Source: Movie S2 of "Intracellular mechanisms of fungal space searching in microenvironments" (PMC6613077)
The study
The authors film living hyphae of the filamentous fungus Neurospora crassa by time-lapse laser-scanning confocal microscopy, on agar, in large open chambers and in narrow PDMS microfluidic structures, and ask how the geometry of the surroundings affects the Spitzenkörper (an assembly of vesicles at the hyphal tip), the microtubules and growth.

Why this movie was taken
It belongs to the baseline description of growth without constraint, against which growth around obstacles is compared. The available text does not make clear whether this hypha is on agar or in a large PDMS chamber. The strain carries GFP-tagged beta-tubulin (Bml-sGFP), so green should report microtubules; red should be the dye FM4-64, used as the Spitzenkörper marker. There is one panel. The white circle and line are a tracking overlay, presumably the current position and past path of the Spitzenkörper; no label says so. Scale bar 5 µm. There are 141 frames; the time interval is not given and no clock is printed.

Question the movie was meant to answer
Where does the Spitzenkörper lie in the tip of an unobstructed growing hypha, and how does its position change over time?

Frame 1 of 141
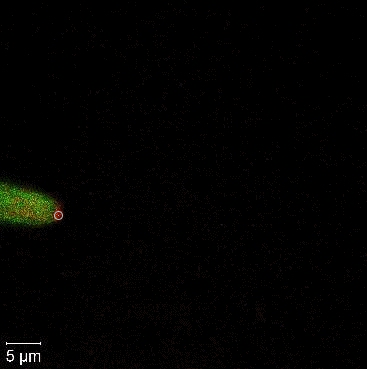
A Neurospora hypha extends only at its tip, where secretory vesicles deliver membrane and wall-building enzymes while turgor pushes the soft new wall outward. From other work, microtubules and actin filaments, with their motors, carry vesicles forward to the Spitzenkörper, where they gather before fusing with the plasma membrane [PMC5133687]. Because this cluster acts as a local supply centre, its position largely sets where the wall expands fastest, and so which way the cell grows. The movie asks how steadily it holds that position when nothing blocks the hypha.

Here the apical compartment lies just inside the field, with about 9 µm visible, tapering from roughly 6 µm wide to a narrow dome, the shape expected of a polarized tip. The paper's Movie S1, the same recording without the overlay, shows that this hypha was already growing and the field had just been moved along with it. FM4-64 signal is concentrated at the extreme apex, where the tracker marks the presumed Spitzenkörper, slightly to one flank of the FM4-64-stained cap. Tubulin-GFP fills the cytoplasm behind but is weak at the very tip; it looks grainy, so single microtubules can't be separated from free tubulin. FM4-64 also mixes through the subapex, probably in endomembranes. The tip appears organized for growth, but one frame can't show extension, and no obstacle is visible ahead.

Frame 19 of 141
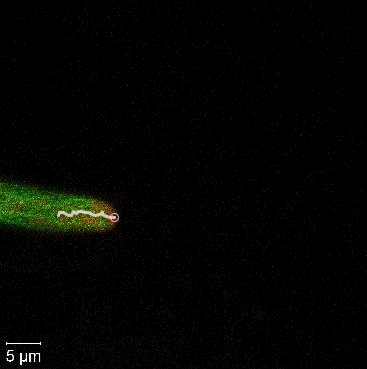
The hypha is growing by apical extension, and its supply centre rides forward with the apex. The tracked Spitzenkörper advances about 8 µm in 18 frames, roughly 0.45 µm per frame with no evident pause, and an FM4-64-rich cap stays at the front. Continued vesicle fusion there probably supplies the new surface. Behind it, a dome gives way to a tube about 6 µm wide, as expected if the wall stiffens once the apex has passed.

The Spitzenkörper does not hold a perfectly fixed line: its path wavers sideways within about 1 µm, yet the hypha keeps its heading. Small shifts in the supply point therefore seem to average out, though tracking error in this noisy signal may contribute to the finest jitter.

Tubulin-GFP extends forward with the cytoplasm, and faint lengthwise streaks now suggest microtubules aligned with the growth axis, suited to carrying vesicles tipward, but single filaments remain unresolved.

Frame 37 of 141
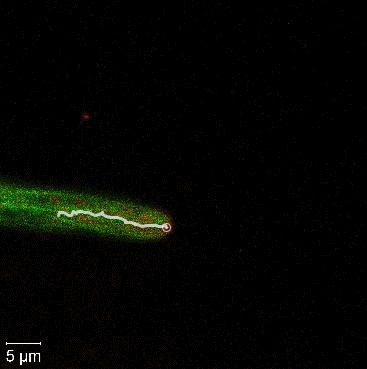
The hypha keeps extending at an almost unchanged pace: the tracked Spitzenkörper advances another 7.7 µm or so in 18 frames, about 0.43 µm per frame. This suggests that vesicle supply, wall expansion and turgor stay in balance.

The Spitzenkörper first veers toward one flank, until about frame 28, then runs straighter. The hypha lies obliquely, so part of that drift simply follows its axis; the true excursion is probably under 1 µm. The dome stays rounded and no sharp turn follows, consistent with small steering deviations being corrected before they redirect growth. FM4-64 remains concentrated at the extreme apex, with changing patches behind it that are probably endomembranes.

Tubulin-GFP now forms clearer lengthwise strands in the subapex, strengthening the earlier suggestion of microtubule tracks along the growth axis. Each probably contains several microtubules, and some may have come into the focal plane rather than newly assembled. Toward the dome the strands fade into grainy signal, so their contact with the Spitzenkörper can't be judged.

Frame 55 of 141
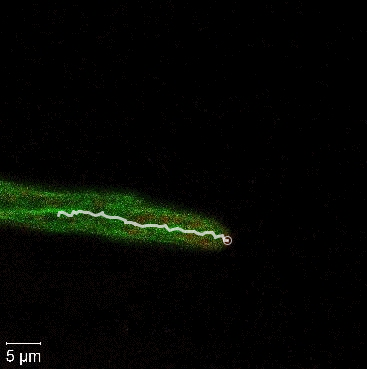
The apex keeps extending at nearly the same pace, about 8.3 µm in 18 frames (near 0.46 µm per frame), without a visible pause. The Spitzenkörper stays at the leading edge with sidesteps of under 1 µm, and the hypha keeps its gently oblique heading, again suggesting that small steering errors are corrected.

The new event is behind the tip: the tube is still widening after the dome has passed. About 15 µm back it grows from roughly 6.3 to 7.4 µm across between frames 38 and 54. One flank moves out by almost 1 µm and swells into a low shoulder that is clear by frame 52 and keeps its place along the hypha as the apex moves on; the opposite flank moves out only about 0.3 µm. The wall has therefore probably gone on yielding there, more on one side. Neighbouring parts of the tube widen less, so this looks like a local excess of a general subapical widening. It could be the start of a lateral branch, which would need its own site of vesicle delivery, but no FM4-64 cap is evident there.

Tubulin-GFP strands still run lengthwise past this region, with no obvious diversion into the shoulder.

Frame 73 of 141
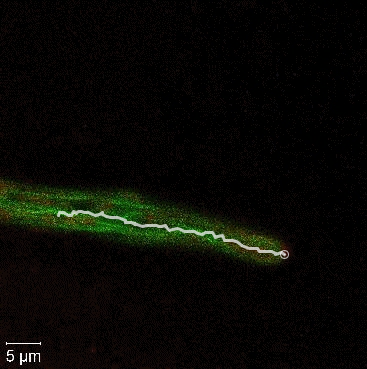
The hypha keeps extending without a pause, and its supply centre shows a brief steering deviation. The tracked Spitzenkörper advances about 8.6 µm in 18 frames (near 0.48 µm per frame). Mostly between frames 58 and 61 it moves toward one flank and sits off-centre in the dome; by frame 73 it is again close to the apical centre and its path has levelled out. The newest hyphal segment slopes slightly toward that same flank, as expected if vesicle delivery briefly favoured expansion there and the dome then caught up. The tilt is only a few degrees, so noise contributes, and cause and effect can't be separated here.

The flank shoulder, now about 24 µm behind the apex, stays in place without elongating or gaining a clear FM4-64 cap. That weakens the branch idea and favours limited local widening.

Tubulin-GFP strands run lengthwise around darker, tubulin-poor gaps in the older region, probably nuclei or vacuoles. Near the dome the signal is still grainy.

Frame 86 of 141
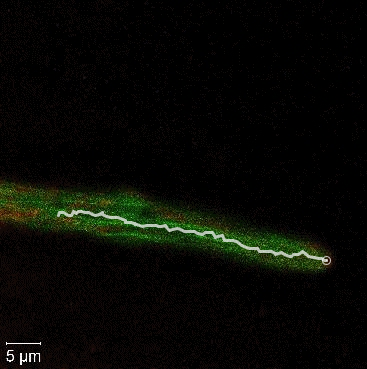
The hypha is still extending steadily, and its supply centre makes a brief sideways excursion that reverses almost at once. The apex advances about 6.1 µm in 13 frames (near 0.47 µm per frame). Between roughly frames 75 and 79 the tracked path veers by under 1 µm toward the flank opposite the previous deviation, then returns by frame 82 and runs along the old heading. The same recording without the overlay (Movie S1) shows a small, dim but discrete FM4-64 spot making this move, though only by about 0.4 µm relative to the hyphal axis, so the excursion is real and the tracker overstates it. The apex lengthens throughout and no lasting bend forms, so the shift was probably too short or too small for biased vesicle delivery to redirect the wall.

The shoulder, now about 29 µm behind the apex, has stopped widening and still has not grown out, further favouring local widening over a branch. Tubulin-GFP strands remain lengthwise in the subapex, while the darker gaps and FM4-64 patches among them change, probably as organelles move or leave focus. An FM4-64-rich zone, probably endomembranes, lies about 40 µm behind the apex.

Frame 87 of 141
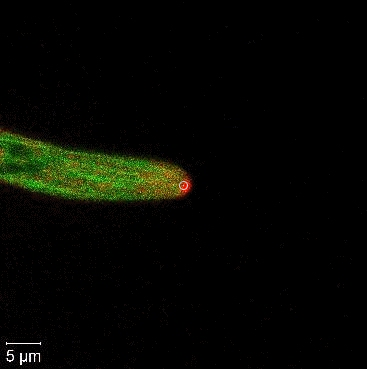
The movie cuts here to an earlier stretch of the same hypha, so the jump in tip position is not growth. The paper's Movie S1, the same recording without the overlay, starts with this view and only later, after the field is moved along with the tip, reaches the stretch shown in frames 1 to 86. The tracked path restarts, and at this earlier time the apex is slightly wider, between 6 and 7 µm across behind the dome, with a different curvature.

The tip shows its supply centre far more clearly. FM4-64 is concentrated in a compact spot at the extreme apex, a micron or two across, close to the hyphal axis, as expected of a Spitzenkörper feeding tip expansion. A thinner FM4-64 rim reaches around one side of the dome, perhaps apical membrane or vesicles. Since the recording begins here, less bleaching probably explains part of the sharper signal.

Behind it, FM4-64 patches, probably endomembranes, lie among lengthwise tubulin-GFP strands that fade in the last few microns. Rounded tubulin-poor gaps about 24 µm back could be nuclei or vacuoles, or the large prevacuolar compartments that in other Neurospora hyphae begin about 25 µm from the tip [PMC10124863]. The gentle bend behind the apex suggests an earlier change of heading.

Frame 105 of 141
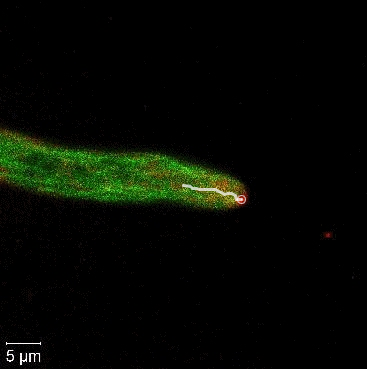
The hypha is turning as it extends, because its supply centre now stays biased toward one flank. The apex advances about 8.2 µm in 18 frames, near 0.46 µm per frame and almost evenly; the faster start in the tracked path is mainly a tracker jump. Through frame 96 the path drifts only gently. The Spitzenkörper then steps toward the convex flank of the older bend, about 0.5 µm off-axis at frames 97 to 99, holds that line while the dome catches up, and steps again to about 0.9 µm off-axis at frame 104. Unlike the brief excursions in the other stretch, this one isn't cancelled: the newest path tilts about 20 degrees that way, roughly back to the heading of the older hypha, leaving a low shoulder on the opposite flank. The tube just behind the dome has barely tilted yet, so the spot goes off-axis first. Sustained asymmetric vesicle delivery probably expands the favoured side faster, although a reorienting dome could also carry the Spitzenkörper with it.

FM4-64 stays compact at the apex throughout, and the spot itself makes these steps, so they are not tracking error. Tubulin-GFP strands run lengthwise up to about frame 99, then look grainier, perhaps from focus; whether microtubules guide the turn can't be judged.

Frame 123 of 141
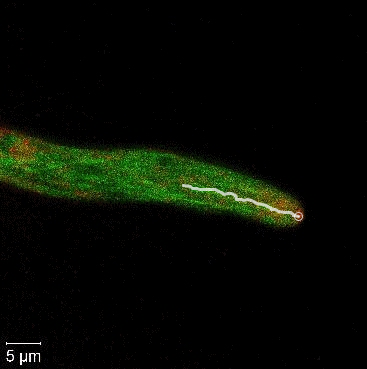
The hypha completes most of its turn, and its growth axis swings into line with the displaced supply centre. The tracked Spitzenkörper advances about 8.5 µm in 18 frames (near 0.47 µm per frame), with no pause, on a nearly constant tilt of about 16 degrees. The FM4-64 spot stays at the extreme apex but about 0.5 to 0.7 µm toward the turning flank until about frame 115; meanwhile the tube just behind the dome rotates from about 10 to 17 degrees, and by frames 120 to 123 the spot is only some 0.2 to 0.4 µm off-axis. Probably the dome has rebuilt around the displaced supply centre, so that supply and growth axis nearly align again and little further curvature develops.

The low shoulder opposite the turn stays put and now lies about 20 µm back, consistent with older wall having stiffened. Nearer the apex the tube is still widening, by about half a micron over this interval, so the wall seems to become rigid gradually over tens of microns.

Tubulin-GFP strands are visible again, some following the bend along the inner flank. A tubulin-poor gap appears near the shoulder from about frame 117 and then drifts tipward, perhaps a nucleus or vacuole carried forward.

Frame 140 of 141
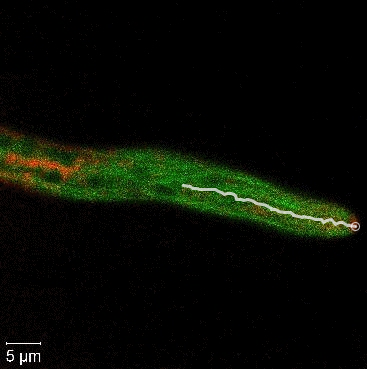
The hypha keeps extending and now eases its turn, so the heading that looked settled at frame 123 was only temporary. The tracked Spitzenkörper advances about 8.3 µm in 17 frames (near 0.49 µm per frame), but its path flattens from about 16 to 10 degrees. It wobbles by well under 1 µm around frames 131 to 137 without bending the tip. The FM4-64 spot stays at the extreme apex, within about 0.4 µm of the axis and sometimes slightly beside or ahead of the tracker, so some of this wobble is tracking error. Supply position and growth direction therefore seem to be adjusted continually.

About 40 µm behind the apex, an elongated FM4-64-rich structure enters view and moves forward at roughly 0.3 to 0.4 µm per frame, a little slower than the tip, beside rounded tubulin-poor gaps that move the same way. In other Neurospora hyphae a zone of large prevacuolar compartments begins about 25 µm from the tip, gives way to a tubular vacuolar network behind, and keeps its position relative to the tip [PMC10124863]; these structures may be its counterpart here, though nuclei are possible for the gaps. The old shoulder stays put, so cytoplasm or organelles are moving through a fixed wall tube, by bulk flow, motor transport or both. Tubulin-GFP strands remain lengthwise.

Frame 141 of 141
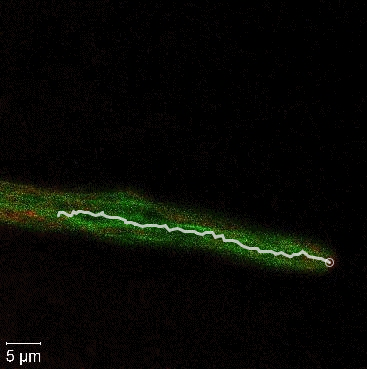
The movie cuts back to the straighter stretch, so the change from frame 140 is not growth or retraction. Movie S1, the same recording without the overlay, shows that this frame directly follows frame 86: the apex has moved on by about another half micron, one more step at the usual rate, and the flank shoulder now lies about 30 µm behind it. In recorded order this is therefore the latest view of the hypha, taken after the turning stretch of frames 87 to 140.

It shows that stretch's whole tracked path at once. The Spitzenkörper makes repeated sub-micron sidesteps, including the brief excursion now about 4 µm behind the tip, yet the path stays within the growing tube and drifts gently along its axis. Without obstruction, this supply centre stays at the apex and wanders slightly. Most deviations cancel here, while in the same hypha's earlier stretch a sustained bias accompanied a turn. The FM4-64 spot is dim, so the finest wobble remains uncertain.

Tubulin-GFP strands run lengthwise behind the tip, but their role in steering remains unresolved.

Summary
A Neurospora hypha grows only at its apex. From other work, microtubules and actin help carry secretory vesicles forward, the Spitzenkörper gathers them [PMC5133687], and local delivery lets turgor expand soft new wall.

The movie shows two stretches of one hypha in swapped order. Movie S1, the same recording without the overlay, runs frames 87–140 first, then a short move of the field along the hypha, then frames 1–86 and frame 141.

In the earlier stretch (frames 87–140) the apex extends about 25 µm. Its Spitzenkörper shifts toward one flank around frames 97–106, the tip turns, the new heading holds to about frame 123, then eases by frame 140. In the later stretch (frames 1–86 and 141) the apex extends about 39 µm with mostly sub-micron sidesteps, notably near frames 58–61 and 75–79, while the heading changes little. The rate is about 0.46 µm per frame in both, without a visible pause.

The tube goes on widening for some 15–25 µm behind the apex. A flank shoulder, clear by frame 52, is the widest place in the later stretch and does not grow out. Tubulin-GFP strands often run lengthwise behind the tip, but contact with the Spitzenkörper is not resolved.

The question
The movie answers this partly. In unobstructed growth the Spitzenkörper lies at the extreme apex, on average 0.2–0.3 µm from the axis of the hypha just behind, and advances with the tip. FM4-64 forms a bright compact apical spot in frames 87–140; in frames 1–86 it is dimmer, but Movie S1 shows a discrete spot where the tracker sits, agreeing with it sideways to about 0.2 µm.

The Spitzenkörper wanders sideways. Brief deviations cancel (frames 58–61 and 75–82), while a sustained bias accompanies a turn (up to 0.9 µm off-axis at frame 104, and 0.4–0.8 µm until about frame 115, while the growth axis swings into line). The movie cannot show whether the shift causes the turn, settle the finest wobble, or give speeds in real time.

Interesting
1. The tube widens on both flanks well behind the dome, from about 6 to 7–8 µm at a fixed place, until the outline stops moving. The wall may become rigid gradually, and the shoulder of frames 52–86 may be a local excess of this or a failed branch. Confidence is good for the widening, low for its cause. Longer z-stacks with a wall stain and tagged chitin synthase would test this.

2. Steering may depend on how long the Spitzenkörper stays off-centre, so that the wall filters out brief shifts. This fits the model in which sustained displacement of the vesicle supply centre makes hyphae meander [PMC5133687]. Confidence is low, with only one clear turn. Lag analysis of offset against curvature in many tips, or displacing the Spitzenkörper with optical tweezers for set times, would test it.

3. Near frame 140 an elongated FM4-64-rich structure about 40 µm back moves forward a little slower than the tip, through a fixed tube; an FM4-64-rich zone lies at a similar distance near frame 86. Organelles may roughly keep their distance from the tip, as described for Neurospora prevacuolar compartments [PMC10124863], by bulk flow or motors. The motion is fairly clear, the identity and mechanism unknown. Vacuole markers, inert tracer particles and microtubule depolymerization would separate these.

